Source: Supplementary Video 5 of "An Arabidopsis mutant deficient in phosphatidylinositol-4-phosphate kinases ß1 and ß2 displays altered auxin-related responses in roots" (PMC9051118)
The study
The authors compare seedling roots of wild-type Arabidopsis thaliana (Col-0) with those of a double mutant lacking two lipid kinases, PI4Kβ1 and PI4Kβ2. They look at root growth, responses to the hormone auxin, the auxin efflux carrier PIN2, movement inside cells and the actin cytoskeleton.

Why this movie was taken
It is the wild-type control (labelled WT) of a pair; the other movie shows the mutant. It films a root hair growing out of a root epidermal cell in a living seedling expressing PIN2::PIN2-GFP. Green is PIN2-GFP, a plasma membrane protein also present on fluorescent structures inside the cell; greyscale is bright field, used to view cytoplasmic streaming. Both channels are overlaid in a single panel. The movie is rebuilt from confocal z-stacks of 18 slices through the hair, shown as maximum intensity projections, at 20 time points; the frame interval is not stated. Field about 106 µm wide; scale bar 10 µm.

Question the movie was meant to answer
How do the cytoplasm and the fluorescent intracellular structures move in a wild-type root hair, and along what paths?

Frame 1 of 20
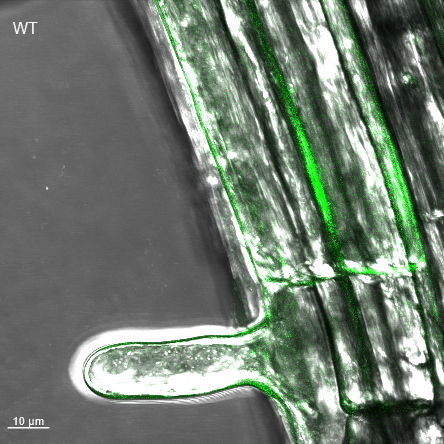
A trichoblast, a hair-forming cell of the root epidermis, has pushed out a tubular hair that now extends about 40 µm from the root surface. Root hairs grow at their tips: in other work, myosin carries organelles along mostly longitudinal actin bundles, driving cytoplasmic streaming [PMC3953408], while secretory vesicles deliver wall material and membrane to the dome. PIN2, an auxin exporter, cycles between the plasma membrane and endosomal compartments, so PIN2-GFP can report both the cell boundary and membrane traffic inside. PI4Kβ1 and PI4Kβ2 make the lipid PI4P at the trans-Golgi network, where cargo is sorted [PMC8277843]; this wild-type hair shows the traffic with both kinases present, the reference for the mutant's paths.

At the start, PIN2-GFP outlines the hair continuously from its base around the rounded tip, with no obvious concentration at the apex. The cytoplasm is already unevenly shared: a dense lane lies along the flank facing away from the nearby end wall, while the other half of the shank is greyer, with scattered granules, and is probably vacuole or thinner cytoplasm. Discrete PIN2-GFP bodies are hard to separate from the granules here. The epidermal cells also carry PIN2-GFP along their borders, strongest on some longitudinal sides, where facing membranes and projection probably add to the signal. One frame cannot show whether the cytoplasm is streaming or the hair is still elongating.

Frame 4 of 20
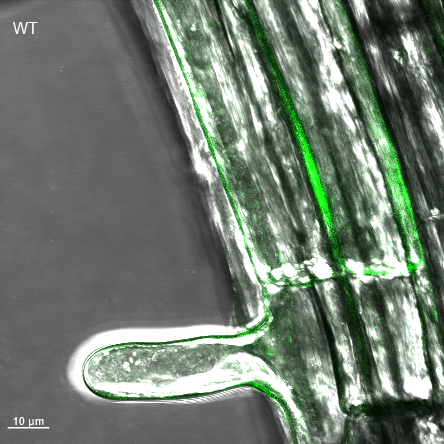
The hair's cytoplasm is being rearranged while its PIN2-GFP outline stays put, as expected if streaming moves the contents inside a stable plasma membrane. The granules take up an almost entirely new pattern in every frame, and a small group of coarse particles now lies behind the tip. Along the flank facing away from the nearby end wall, probably the shootward side because hairs usually emerge near a trichoblast's rootward end, the dense lane stays. At the hair's base it thickens into a broad band that bends round into the trichoblast body, so cytoplasm visibly links hair and cell body.

Actin-myosin transport is the likely driver, but granules inside the hair cannot be matched between frames, so neither direction nor speed can be read there. One structure elsewhere can be matched: in a cell farther into the root, a cluster of refractile granules with signal in the GFP channel shifts along the cell's long axis and, after frame 2, travels about 8 µm away from the level of the hair. It is probably a group of organelles, and its signal could be autofluorescence.

The tip does not advance beyond the slight drift of the whole root, so these frames show internal motion and no measurable growth.

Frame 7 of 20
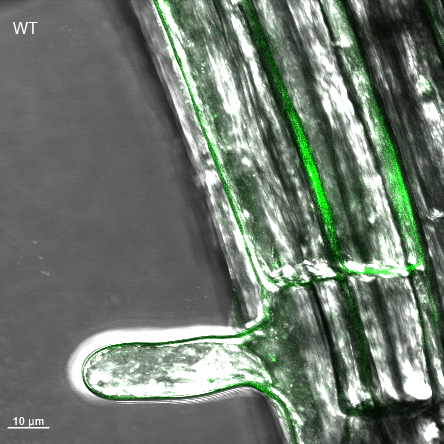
The hair's cytoplasm spreads out from its dense lane into a network of strands, so the streaming routes are themselves mobile. The lane along the flank facing away from the end wall frays, but it does not disappear: it remains the densest part of the hair. By now, oblique and lengthwise strands reach into the middle of the shank, and the greyer interior is broken into patches. Probably actin bundles and the cytoplasm they carry have shifted around or through the vacuole; the projection stacks depths, so strands that seem to cross may lie at different levels. At the base, the smooth band into the trichoblast body also loosens into strands. The coarse particles behind the tip dispersed early, as expected if transport carries organelles away from the dome.

PIN2-GFP still marks an unchanged boundary, and the tip does not measurably advance. PIN2-GFP specks in the trichoblast near the hair base may be endosomes, but none can be followed into the hair.

In the cell farther into the root, the granule cluster with GFP-channel signal reverses and moves about 10 µm along the cell's axis toward the level of the hair within two frames. That is directed transport along the cell, probably on actin bundles, though the cluster's identity is unknown.

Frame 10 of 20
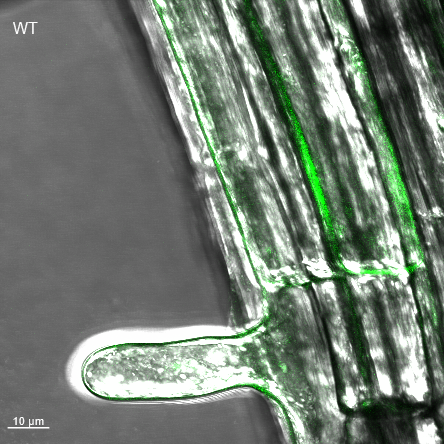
The hair's cytoplasm reaches its widest spread so far: strands and coarse granules now occupy the half of the shank that was grey, while the dense lane along the flank facing away from the end wall holds throughout. Dense cytoplasm gathers behind the tip in the next frame and thins there afterwards, and by now the proximal shank and neck are full almost from flank to flank, with greyer cytoplasm left mainly nearer the tip. So material spreads across the hair without emptying the lane, probably as actin bundles fan out and the vacuole gives way, though part of this could be strands rising into the imaged depth.

PIN2-GFP specks stand out among the granules of the mid-shank, but they cannot be matched between frames. One larger PIN2-GFP body, roughly 1–2 µm across, behaves differently: in the trichoblast beside the hair base it stays within about 1–1.5 µm over frames 8–10. It is probably an endosomal or trans-Golgi aggregate held outside the main stream.

In the cell farther into the root, the granule cluster with GFP-channel signal continues the same way, about 10 µm more toward the level of the hair. The hair tip still does not measurably advance.

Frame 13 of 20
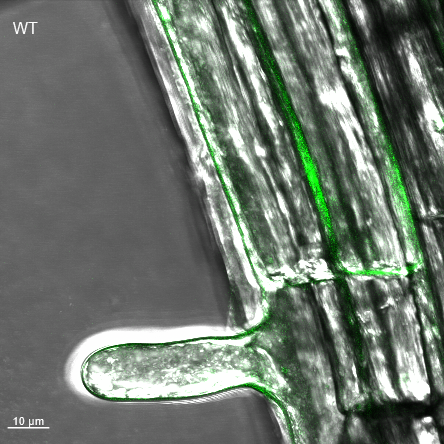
The half of the hair opposite the main lane clears again, while the lane along the flank facing away from the end wall persists, so a route can outlast the particles using it. Coarse particles gather behind the tip in the next frame and the dome stays dense for one more, then they partly disperse, probably as streaming turns around below the dome. The opposite half becomes greyer over the following two frames, back to about its state at the start of the movie.

At the base, strands shift until a curved one arches from the hair into the trichoblast body, a narrower link than the broad band seen there early on. The larger PIN2-GFP body beside it stays within about 1 µm in all three frames, so it is apparently held in place while strands rearrange around it. Streaming extends beyond the hair: a few particles appear near the trichoblast's end wall and are gone a frame later, while an irregular cluster, probably organelles, appears in a neighbouring cell.

PIN2-GFP stays strong on one stretch of end wall, curving up into the cell across from the hair-bearing file. If that wall marks the trichoblast's rootward end, this fits PIN2's known shootward polarity. The tip does not measurably advance.

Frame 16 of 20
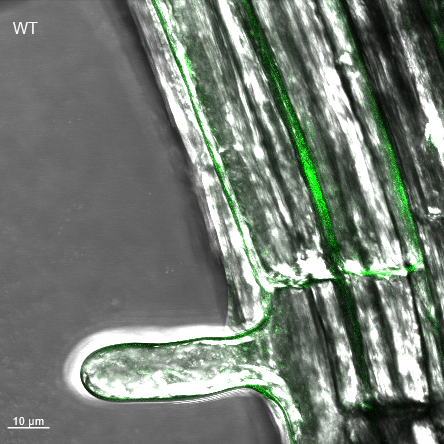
The hair's cytoplasmic route into the trichoblast body firms up again. The lane along the flank facing away from the end wall persists throughout, and the arching strand at the base shifts from frame to frame; by now a broad band bends closely around the base and runs on into the body, as one did early in the movie. This supports one recurring path between hair and cell body, probably actin bundles regrouping at the bend, though particles still cannot be followed along it. Smaller PIN2-GFP specks also lie on the other side of the base, near thinner strands, so this lane may not be the only route. The larger PIN2-GFP body in the trichoblast keeps its place to within about 1 µm beside the shifting strands, though its signal is weaker, so not every labelled structure is swept along.

Outside the hair, the organelle cluster in the neighbouring cell is gone within about two frames, whereas material heaped against the end wall of the next cell in the hair's file stays and only changes shape. Cell ends may hold organelles longer, perhaps where streaming turns around.

PIN2-GFP borders persist, and the tip moves no farther than the drifting root tissue, so no growth can be claimed.

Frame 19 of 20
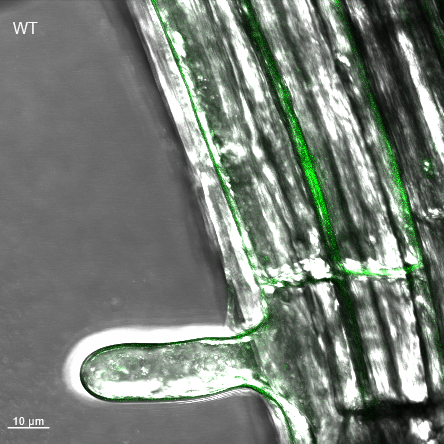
The hair keeps its main streaming lane with little change in how its contents are shared. The lane still follows the flank facing away from the end wall, and its inner edge becomes slightly sharper as cytoplasm thins along the midline; the opposite half was already sparse and stays so, with scattered granules and PIN2-GFP specks in new places. The band into the trichoblast body stays continuous for two frames, then narrows at the bend while remaining broad farther into the body. This supports a lasting path whose load varies, probably as cytoplasm shifts along or around its actin bundles.

On the other side of the base, the PIN2-GFP specks have mostly dispersed, and the larger body beside the base is now faint. An oblique edge borders a darker pocket in the neck, perhaps vacuole. A coarse particle in the trichoblast appears for one frame only, too brief to give a direction.

In the cell farther into the root, a compact granule cluster with GFP-channel signal moves about 2 µm between frames 18 and 19, along the cell and away from the level of the hair. The material at the next cell's end wall is still there, merely reshaped, consistent with slower clearance. The hair tip does not measurably advance.

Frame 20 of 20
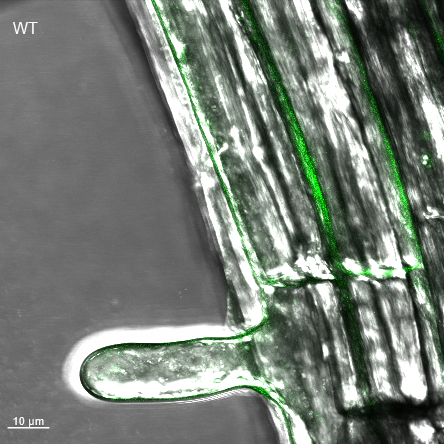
The hair's cytoplasm keeps moving along the same main route to the end. The dense lane still follows the flank facing away from the end wall, and granules in the sparser half have changed places around it. At the bend, the band is broken into thin strands but stays broad in the trichoblast body, again suggesting a lasting route with a varying load.

Neighbouring cells also rearrange: one lengthwise strand widens into a broad patch, probably organelles gathering as actin bundles shift. In the cell farther into the root, the granule cluster with GFP-channel signal moves on by nearly 2 µm in the same direction as in the frame before, away from the level of the hair. Its two bright granules and a dimmer third keep their arrangement, so it is very probably the same cluster. It may be an endosomal group or autofluorescent plastids. The heap at the next cell's end wall remains, only reshaped.

The PIN2-GFP outline and tip hold still apart from tissue drift. Overall, this wild-type hair shows mobile contents and a persistent lane within a stable membrane, but no measurable growth and no flow direction inside the hair; a clear direction is seen only for the cluster outside it.

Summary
A wild-type root hair keeps moving its cytoplasm inside a plasma membrane that PIN2-GFP marks continuously. In other work, myosin carries organelles along actin bundles [PMC3953408]; that mechanism probably applies here, but neither component is labelled. Dense cytoplasm lies along the flank facing away from the nearby end wall in all 20 frames. Around frames 6–11 it also spread as strands and granules into the opposite half, which cleared again by frames 12–13 and stayed sparse. A band linking hair and trichoblast body was broad in frames 3–5, loosened into strands, returned by frames 16–18, and had thinned at the bend by frame 20. Small PIN2-GFP specks in the hair changed pattern in every frame, but one larger body beside the base, probably endosomal or trans-Golgi, stayed within about 1.5 µm in frames 8–16. Neighbouring cells also rearranged.

The tip lies about 0.7 µm farther out at the end, but the root tissue drifts about 0.9 µm the same way, so no growth is detected. The frame interval is unknown, so no rates follow.

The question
Partly answered. The cytoplasm follows mainly lengthwise strands, with a persistent lane on one flank (frames 1–20) and a recurring route around the base into the trichoblast body (frames 3–5 and 13–20). The strands are themselves mobile: in frames 6–11 they fan out across the shank while the lane remains. Coarse particles gather and disperse behind the tip (frames 4–5, 8 and 11–13), suggesting that streaming turns around there, as described for mitochondria in other root hairs [PMC3953408]. Fluorescent structures behave in two ways: specks in the shank change place, probably carried by streaming, while the larger body by the base stays put. Inside the hair no particle can be followed, so direction, speed and a complete circuit remain unseen. Projection merges depths and favours bright strands.

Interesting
A granule cluster with GFP-channel signal can be followed in a cell farther into the root. It moves about 19 µm along the cell toward the level of the hair in frames 5–10, and a similar cluster moves about 4 µm the other way in frames 18–20. The movement is clear; whether it is one cluster throughout, and whether the signal is PIN2-GFP or plastid autofluorescence, is not. A plastid marker, spectral imaging and an unlabelled control root would test this.

The PIN2-GFP body beside the hair base holds its place in frames 8–16 while cytoplasmic strands shift around it, then becomes faint. It could be tethered, or sit in a quiet pocket next to the vacuole. Its persistence is fairly certain, its identity is not. Endosome, trans-Golgi and vacuole markers with fast imaging, with or without latrunculin B, would help.

PIN2-GFP dims by roughly a third on longitudinal epidermal borders between frames 1 and 20, on the outer face as well as between cells, and by about a sixth on the hair outline. A decline shared by so many membranes is most likely bleaching or focal drift, and selective internalisation is not shown. Full z-stacks alongside a second membrane marker would separate these.

